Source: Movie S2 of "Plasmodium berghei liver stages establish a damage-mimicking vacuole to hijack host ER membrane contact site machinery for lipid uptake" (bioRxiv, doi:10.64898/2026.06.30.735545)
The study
The authors examine how the malaria parasite P. berghei, which grows inside liver cells within a membrane-bound vacuole, interacts with host membranes and host proteins. They use infected cultured cells, primary mouse hepatocytes and living mice.

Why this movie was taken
It is the in vivo counterpart of live imaging done in cultured cells. A transgenic mouse expressing GFP-LC3 throughout its body was infected with fluorescent P. berghei (parasites expressing mCherry in the cytosol) and filmed by intravital confocal microscopy at 4 h post-infection. Green is GFP-LC3, a host protein of autophagy-related pathways that can become attached to membranes; magenta is the parasite. No drug treatment is mentioned. Single panel, one image every 4 s; the printed clock runs from 0 to 280 sec. Scale bar 10 µm.

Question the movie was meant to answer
In a living animal, how is the GFP-LC3 signal arranged relative to the parasite, and does its shape or distribution change over a few minutes?

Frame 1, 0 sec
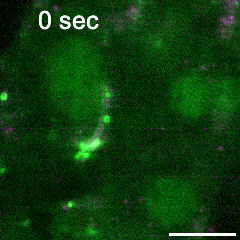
This is a hepatocyte in a living mouse liver, about four hours after a sporozoite settled in it. In known infections, the sporozoite enters by folding host plasma membrane around itself, so it lies inside a parasitophorous vacuole whose membrane faces the host cytosol. Host LC3 is normally soluble, but enzymes can couple it to lipid, either on autophagosomes or directly on single membranes such as this vacuole. GFP-LC3 therefore reports where host membranes have been marked, and the movie asks whether that marking is a static coat or keeps being reshaped.

The parasite still has its slender, curved sporozoite form, roughly 12 µm long, and has not rounded up into a trophozoite. Its mCherry is faint, and it lies along a large, diffusely GFP-bright body that is probably the host nucleus, where soluble GFP-LC3 is known to accumulate. LC3 is already concentrated here, but unevenly: a dense, lobed cluster covers one end, while the rest of the body carries weaker signal and two discrete spots. One spot looks like a ring about 1 µm across, suggesting LC3 around a vesicle or a bulge of the vacuole membrane; one optical plane cannot separate these. Scattered puncta elsewhere may be ordinary autophagosomes. Whether any of this moves is not yet known.

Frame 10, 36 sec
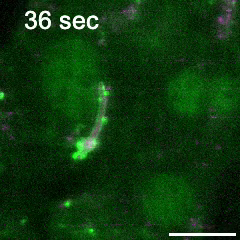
The LC3-marked membrane keeps the same layout over these 36 seconds. The lobed cluster stays at one end of the parasite, and the ring-like spot keeps its place along the shaft. A freely passing autophagosome would probably have drifted off, so the ring is more likely a bulge of the vacuole membrane or a vesicle docked on it. By 36 seconds the LC3 near the opposite tip is resolved as three small patches, lying on both flanks of the mCherry shaft, as expected for marks on a membrane around the parasite.

At 8 and 16 seconds the side ring fades while a second round LC3 body appears between cluster and nucleus, and a short LC3 stub points from the cluster into host cytosol. All three changes reverse by the next frames, so a different depth explains them better than vesicles forming and vanishing. The parasite also straightened at 16 seconds, but neighbouring nuclei were stretched with it, so tissue motion explains this, not motility.

At the clustered end the mCherry body is wider, and the LC3 lobes lie beside and beyond it, so the cluster probably includes membrane that extends away from the parasite rather than a tight coat. The wider end could be early rounding or simply a tilted parasite.

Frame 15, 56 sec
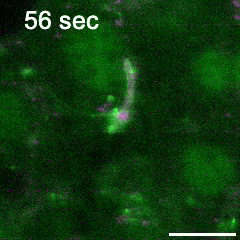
The LC3-marked membrane around the parasite holds its arrangement for another 16 seconds: up to 52 seconds the end cluster, the side ring and three small spots near the opposite tip stay in place on the shaft. The side ring is clearest at 44 seconds, with a dim centre, as expected for LC3 on the surface of a vesicle or bulge. A similar LC3 ring lies well away from the parasite, so ring shape alone does not identify vacuole membrane.

At 56 seconds the tissue jumps, nuclei included, and a different depth comes into view. The lost side ring and dimmer cluster are therefore probably not remodelling, and the round LC3 body beside the cluster is the one already glimpsed at 8 and 16 seconds. This plane shows mCherry concentrated in the cluster end, consistent with a cytosol-filled bulge flanked by LC3.

A thin, faint LC3 strand now leaves the cluster and bends away through the host cytosol for roughly 10 µm. It starts where the short stub pointed at 8 and 16 seconds, so it could be a membrane tubule lying mostly at this depth. It is still a single, motion-affected frame.

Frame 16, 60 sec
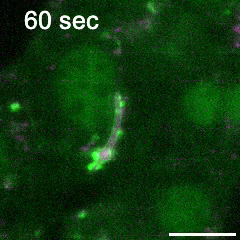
The LC3-marked membrane has its earlier layout back only 4 seconds later, which supports the reading that the loss at 56 seconds was a change of depth, not remodelling. The parasite and the neighbouring nuclei have moved together by 5 to 7 µm, so the tissue carried them. The side patch and the patch near the tip are back on the same flank of the shaft, as expected if they are attached to the vacuole or part of its membrane.

The clustered end is now better resolved. GFP-LC3 partly encircles the mCherry-filled bulge, with a weaker rim on the side facing away from the bright lobes. This fits LC3 on the vacuole membrane around the parasite's cytosol. Two dense lobes sit beside and beyond the bulge with little mCherry, so they are probably host-derived membrane, either vacuole extensions or docked vesicles.

The round LC3 body persists but is dimmer, probably lying at another depth. The faint strand is not visible, so a tubule remains unconfirmed.

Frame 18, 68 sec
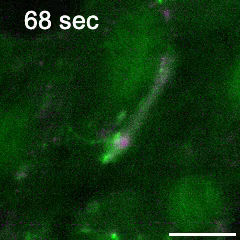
The vacuole probably does carry a thin, LC3-marked membrane tubule. At 68 seconds a faint, curved GFP-LC3 strand again runs from the clustered end into the host cytosol, for roughly 6 µm. It was seen at 56 seconds and missing at 60 and 64, so it more likely lies at a depth reached only when the tissue shifts than grows and retracts each time. It shows no clear mCherry, as expected for membrane without parasite cytoplasm. A host membrane merely touching the cluster is still possible, and motion during the scan may have altered its length and curve.

At 64 seconds the cluster, side patch and tip patches still held their places, with the patch at the tip faintly ring-like. Their loss or blurring at 68 seconds, along with the parasite's apparent lengthening to about 18 µm, coincides with stretching of the adjacent nucleus, so neither shows LC3 removal or parasite growth.

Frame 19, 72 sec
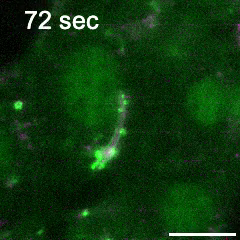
The LC3-marked membrane regains its earlier arrangement within 4 seconds, so the smearing at 68 seconds was not LC3 loss. The parasite again measures about 12 µm and is curved, so its apparent lengthening was tissue motion.

Three small LC3 patches sit near the tip, on both flanks of the shaft. The side patch, on the flank away from the nucleus, again has a dim centre. Between patches the shaft carries little LC3. In cultured cells, LC3 photolabelled on the sporozoite's vacuole diffuses along the membrane yet gathers into patches (PMC5438358). Patches lasting over a minute could therefore be domains of the vacuole membrane itself, as well as bulges or docked vesicles.

At the clustered end, LC3 flanks the mCherry bulge on both sides, and separate lobes project beyond it with little mCherry. They resemble the LC3-rich membrane clusters that extend this vacuole into host cytosol in the same study. The strand is out of view again, as expected if this plane misses it.

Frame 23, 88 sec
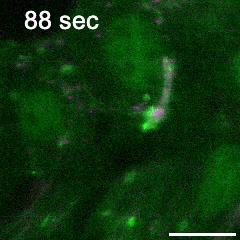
The LC3-marked membrane shows no convincing remodelling over these 16 seconds; the liver's movement is instead carrying different depths of the same structure into view. The side patch and the separate tip patches soften at 80 seconds, are back in place at 84, and at 88 the side patch is lost and the tip patches blur together. Parasite and adjacent nucleus move together by about 8 µm in that last step, so this is unlikely to be LC3 release.

At 80 seconds GFP-LC3 surrounds the mCherry-filled bulge, with a weaker rim on the flank away from the nucleus. At 88 that rim is barely detectable while the lobes remain, suggesting that LC3 coverage of the bulge varies with depth. The small LC3 body between cluster and nucleus shows at both times and faintly between them, so it is probably a persistent neighbouring vesicle.

The plane at 88 resembles that at 56 seconds, and the thin LC3 strand is back on the same path, leaving the cluster and bending away for about 10 µm. A third appearance at the same place strengthens the case for a lasting membrane tubule seen only at this depth.

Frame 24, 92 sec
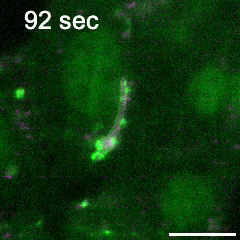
The LC3-marked vacuole shows its earlier layout again after 4 seconds, so the losses at 88 seconds were a change of depth. Parasite and adjacent nucleus have shifted together by about 7 µm. The side patch is back about 4 µm along the shaft from the bulge, and the tip patches are separate again. LC3 coupling to membrane usually takes minutes in other systems, so removal and reattachment at the same sites within one frame is implausible.

In this plane GFP-LC3 lines both flanks of the mCherry-filled bulge, including the rim nearly lost at 88. Beyond it, the far lobe has a slightly dim centre, suggesting folded or vesicular membrane rather than a solid protein aggregate.

The small LC3 body between cluster and nucleus keeps its position relative to the bulge, though dimmer, supporting a persistent neighbouring vesicle. A faint speck in the mCherry channel beside the cluster also stays put; similar specks elsewhere suggest hepatocyte autofluorescence, not shed parasite material. No strand is visible.

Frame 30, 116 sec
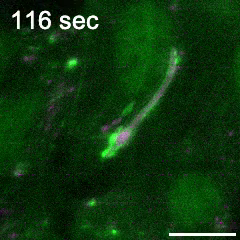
The vacuole keeps its LC3-marked sites through 112 seconds, with no visible budding, fusion or loss that motion cannot explain. The side patch fades at 100 seconds while the small LC3 body between cluster and nucleus brightens. At 112 this reverses: the patch is a distinct spot about 1 µm across and the body nearly vanishes. This opposite behaviour, also seen at 56 seconds, suggests that they sit at different depths and are not exchanging LC3. The thin strand keeps company with the body: at 100 its base and a faint arc reappear on the path seen at 56 and 88 seconds, and at 112 they are gone.

At 112 GFP-LC3 overlaps part of the mCherry bulge, and the rim away from the nucleus is strong; at 100 and 116 that rim is weak. The vacuole membrane there is probably only partly coated.

At 116 the parasite appears about 19 µm long, but a distant LC3 punctum shifts about 9 µm with the parasite tip, while puncta beyond the cluster end move only about 1 µm. Tissue motion during the scan therefore explains the lengthening, the smeared patches and the elongated neighbouring body.

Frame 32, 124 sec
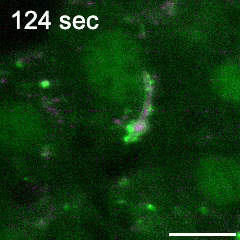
The vacuole keeps the same LC3-marked sites once the tissue relaxes, so the loss of patches at 116 seconds was not remodelling. By 120 seconds the parasite is again about 12 µm long and curved, with three tip patches and a sharp, round side patch about 1 µm across.

At 120 GFP-LC3 is also strong on the bulge flank away from the nucleus. By 124 that rim and the side patch have both weakened, while the small LC3 body between cluster and nucleus and the mCherry-channel speck beside the cluster reappear faintly. The rim and patch also strengthened together at 112, so they probably share one depth, with the body and speck at another; 124 seems to sample a plane in between.

A vesicle well away from the parasite offers a useful comparison: its LC3 forms a clear ring at 120 and a filled spot at 124. Ring-to-spot changes on the vacuole therefore need not mean LC3 is rearranging. The lobes beyond the bulge persist. Only a faint stub, 2 to 3 µm long, leaves the cluster at 124, where the strand starts in other planes.

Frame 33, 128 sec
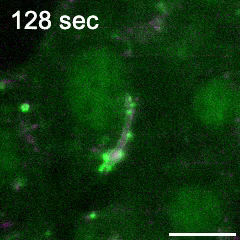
The vacuole shows the same LC3-marked sites in a slightly different optical section, with no convincing remodelling over these 4 seconds. Parasite, adjacent nucleus and a distant LC3 vesicle all shift together by about 5 µm, so the tissue carried them. The side patch is again a compact spot about 4 µm along the shaft from the bulge, and the rim away from the nucleus brightens with it, while the small LC3 body and the mCherry-channel speck weaken. This repeats the pairing seen at 112 and 120 seconds and strengthens the reading that these sites lie at different depths. The distant vesicle also regains a hint of its ring.

The three tip patches are well separated on both flanks. Beyond the bulge, the far LC3 mass now looks forked, with two lobes divided by a notch. It is probably several adjoining vesicles or a folded vacuole extension; a single frame cannot show that it has just split. No tubule is visible.

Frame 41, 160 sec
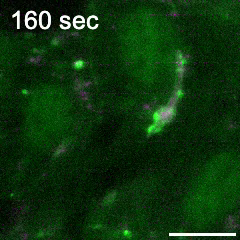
The vacuole keeps its LC3-marked sites for another 32 seconds, with no convincing budding, fusion or spreading. The side patch stays about 4 µm from the bulge throughout, weakening at 156 seconds and recovering at 160. The forked mass beyond the bulge merges, separates and merges again without progressing, so the notch was not a split in progress. A distant LC3 vesicle likewise alternates between ring and spot, as expected from changing depth.

By 160 seconds the bulge looks broader, ringed by weak LC3, and its outer lobes look drawn out. Parasite and adjacent nucleus have moved together by 8 to 9 µm since 156, whereas puncta farther along the scan moved under 3 µm; motion during imaging therefore explains this better than rounding or membrane extension.

The side patch is now bright while the far rim is weak and the small neighbouring body is absent, so my two-depth scheme was too simple; tilt probably matters too. No strand is visible.

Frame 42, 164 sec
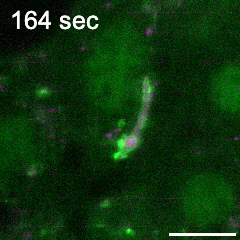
The vacuole keeps its LC3-marked lobes at the bulge, and most differences over these 4 seconds look like a new optical section rather than remodelling. The parasite, adjacent nucleus and a distant LC3 vesicle all shift together by about 7 µm. The bulge is compact again, with a strong mCherry core and a weaker GFP-LC3 rim, so its broadening at 160 seconds was not early rounding.

The small LC3 body between cluster and nucleus reappears about 3 µm from the bulge as a faint ring roughly 1 µm across, supporting a neighbouring vesicle rather than a protein clump. Meanwhile the side patch fades to a weak smear, repeating their opposite behaviour.

Near the tip, LC3 now forms a short line along the flank away from the nucleus instead of separate patches. The parasite is not noticeably lengthened, so this could be a section grazing a thinly coated edge, but spreading cannot be inferred from one frame. A faint stub again marks the start of the strand, without its longer arc.

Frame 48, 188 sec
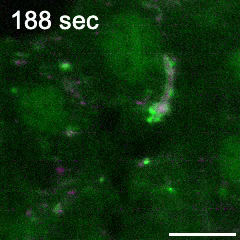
The vacuole's LC3-marked membrane again keeps its sites, and the thin line near the tip at 164 seconds was not LC3 spreading: by 172 seconds the tip carries separate patches again. At 172 and 176 the side patch is a compact spot and the small body between cluster and nucleus nearly vanishes; at 180 the body returns and the patch weakens. A vesicle far from the parasite shows its ring only at 172 and 176. That shared timing favours a depth change over local remodelling and partly restores the two-depth scheme I called too simple at 160.

At the bulge, GFP-LC3 overlaps the mCherry core at 172, then returns to a weak rim. The dense lobes beside and beyond it persist throughout, probably as stable host-derived membrane.

By 188 the parasite looks about 10 µm long, but since 184 puncta beyond the cluster have shifted about 7 µm against roughly 3 µm at the tip, so tissue motion during scanning, not contraction, explains the shortening. No clear strand is visible.

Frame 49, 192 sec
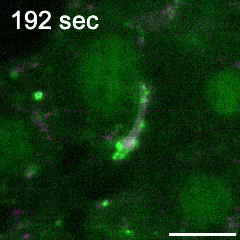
The vacuole keeps its LC3-marked sites as the tissue recoils, and the parasite is again about 12 µm long and curved. This confirms that its shortening at 188 seconds was scan distortion, not contraction. Puncta beyond the cluster have moved about 9 µm since then, but the parasite tip only 5 to 6 µm, so the image has stretched back along the parasite's length.

The same stretching probably explains why the dense lobe beside the bulge now stands apart from the longer, knobbly mass beyond it; this is not evidence of fission. That mass still contains little mCherry, as expected for host-derived membrane. Small LC3 patches are separate again near the tip, and the side patch lies 3 to 4 µm from the bulge. The small neighbouring body and the mCherry-channel speck remain faintly visible together with the side patch, so this plane probably cuts between their depths. No tubule is visible.

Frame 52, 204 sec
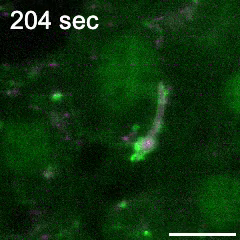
The vacuole keeps its LC3-marked sites through another change of depth. At 196 seconds the side patch and tip patches are compact, the distant vesicle shows its ring, and the small body between cluster and nucleus is absent. By 200 the patch has faded to a weak smear, the distant vesicle has lost its ring, and the body appears as a ring about 1 µm across, 3 µm from the bulge as at 164. Simultaneous changes in unconnected structures argue against local LC3 transfer. The body remains at 204, supporting a persistent vesicle whose membrane carries LC3.

The thin LC3 strand returns with the body. At 200 it leaves the cluster and curves into the host cytosol for about 10 µm, on nearly the path seen at 56 and 88 seconds, and its base persists at 204. The base follows the scan direction, but the outer arc does not, so a scan streak cannot explain it. A persistent LC3-marked tubule extending from the clustered vacuole membrane is now the likeliest reading, although only a vacuole marker could prove continuity.

This section cuts the bulge through a strong mCherry core, with dense LC3 on the nucleus-facing flank and only a weak rim opposite, consistent with uneven vacuole coating. The lobes beyond it persist.

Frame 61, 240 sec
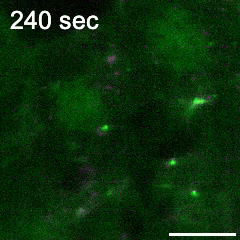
The vacuole keeps its LC3-marked sites through 232 seconds, and the parasite's near-disappearance at 240 is best explained by the tissue moving out of plane. At 208 the strand's base is still faintly present. At 216 the side patch is a clear ring about 1 µm across and GFP-LC3 covers much of the bulge, with little mCherry, so this section probably grazes a coated face of the vacuole. From 224 to 232 the mCherry core, its weaker rim and the separate tip patches return, along with a faint neighbouring body. A thin LC3 line also shows beside the distant vesicle, about 12 µm from the cluster; it could be the strand's far part or the edge of a hepatocyte.

By 240 both nearby nuclei and the LC3 puncta beyond the cluster have shifted together by about 8 µm. A short LC3 mass lies where the cluster should be, but the mCherry shaft is missing, and the distant vesicle's LC3 is gone too; parasite death or escape would not affect that vesicle. The mass is probably LC3-rich host membrane extending to a depth without parasite cytoplasm. Its faint tails could be folds or short tubules, but one motion-affected frame cannot show outgrowth.

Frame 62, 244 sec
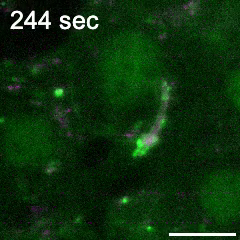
The parasite and its LC3-marked vacuole are back in view 4 seconds later, so their near-absence at 240 seconds was a change of depth, not parasite loss or membrane disassembly. The nuclei and puncta beyond the cluster shift together by about 8 to 10 µm, and the distant LC3 vesicle returns as a filled spot.

Allowing for that shift, the isolated LC3 mass at 240 falls on the bulge and its lobes. One of its tails points along the lobes beyond the bulge, and the other toward the bulge's far flank. This makes the tails more likely parts of the clustered membrane seen at another depth than tubules. The long strand is a separate structure: a thin LC3 line again runs beside the distant vesicle and curves toward the cluster along the strand's earlier course.

The mCherry shaft is again slender and curved, with the side patch 3 to 4 µm from the bulge and small LC3 patches near the tip, the innermost faintly ring-like. The neighbouring body and mCherry-channel speck are visible with them. LC3 thus keeps its uneven, patchy arrangement, which suggests stable membrane domains or docked vesicles.

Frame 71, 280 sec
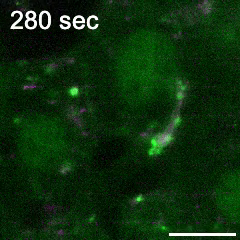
The vacuole ends the movie with its LC3-marked membrane still gathered at one end, after 36 seconds of relatively calm tissue. Parasite, adjacent nucleus and the distant LC3 vesicle sit about 2 µm from their 244-second positions, having moved together. The parasite remains slender and about 12 µm long, with no sign of rounding into a trophozoite.

At 248 and 252 seconds a thin LC3 line runs beside the distant vesicle and curves toward the cluster, with faint signal along the remaining gap, tracing an arc of about 12 µm. By 260 to 280 only its far part remains visible, straighter and ending in a bright point. The lost part may lie out of focus or may have moved, and the far part could instead be a hepatocyte edge.

Depth still explains the reciprocal changes: the neighbouring vesicle is clear at 248 seconds while the side patch is weak. By 268 to 272 the patch is compact and the bulge's far rim brighter as the vesicle fades; at 280 the vesicle faintly returns. The lobes beyond the bulge change outline even in these calmer frames, from a tapered mass to a shorter, notched one, so small local movements are possible, though focus could do the same. Over 280 seconds LC3 forms a persistent, uneven coat with associated lobes and probably a long tubule, whose growth or retraction one plane every 4 seconds cannot show.

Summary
After a sporozoite enters a hepatocyte, it lies inside a vacuole whose membrane faces host cytosol. In other work, host enzymes couple LC3 mainly directly to this membrane (PMC12845237); GFP-LC3 alone cannot separate that from delivery on autophagic vesicles. At 0 sec, about 4 h after infection, the parasite is still slender, curved and roughly 12 µm long beside a probable host nucleus. GFP-LC3 is already gathered at one end, around an mCherry-filled bulge and in lobes beyond it containing little parasite cytosol. Smaller patches mark the shaft and opposite tip.

This layout recurs at 72, 124, 192 and 280 sec. Tissue motion and changing depth explain most differences: apparent lengthening at 68 and 116 sec, shortening at 188, and near-disappearance at 240, each reversed by the next frame. Whenever the deeper or shallower plane containing a neighbouring vesicle comes into view, a thin LC3 strand tends to appear with it, leaving the cluster and curving into host cytosol (56, 68, 88 and 200 sec). The parasite did not round up, and no budding, fusion or LC3 loss was convincing.

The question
The movie answers the first half clearly for this one parasite: LC3 is polarised and patchy, with a dense cluster at one end, a side patch 3 to 4 µm along the shaft, and small patches near the tip (0, 72, 192 and 280 sec). The cluster also probably carries a thin tubule. The strand follows nearly the same path at 56, 88 and 200 sec for about 10 µm, and at 248 to 252 sec for about 12 µm. It contains no clear mCherry, as expected for membrane without parasite cytoplasm. Its far part, near a distant vesicle, could instead be a hepatocyte edge, and no vacuole marker proves continuity.

It answers the second half only partly. The overall distribution persisted for 280 sec. The strand's comings and goings match changes of depth, so growth and retraction are not shown. In the authors' cultured-cell movie, by contrast, LC3 tubules many micrometres long lengthen, shorten and change branches over tens of seconds. The lobes varied in shape here, even in calmer tissue from 244 to 280 sec, but a single moving plane cannot separate remodelling from focus.

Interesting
1. The LC3-rich end coincides with the mCherry bulge and is where the strand starts. In cultured cells, LC3 on the sporozoite's vacuole gathers in membrane extensions at the parasite's posterior end (PMC5438358), so this end may be posterior. The association is clear in this cell; its polarity is a guess. Co-imaging a vacuole-membrane protein and an apical marker in many parasites would test it, and show whether the strand is vacuole membrane.

2. The side and tip patches stay separate for minutes. LC3 diffuses along this vacuole yet collects in patches in cultured cells (PMC5438358), so they may be domains of the vacuole membrane, bulges or docked vesicles. I am fairly confident they persist, but not of their nature. Photobleaching would test exchange, and correlative electron microscopy would show membrane continuity.

3. A vesicle about 1 µm across recurs some 3 µm from the bulge (8, 56, 164, 200 and 280 sec). It could be an autophagosome, an LC3-marked lysosome, a vesicle shed from the vacuole, or part of the vacuole at another depth. I am moderately confident it is a persistent structure. Fast volumetric imaging with lysosome and vacuole markers, and hosts lacking canonical autophagy or LC3 conjugation to single membranes, would discriminate.

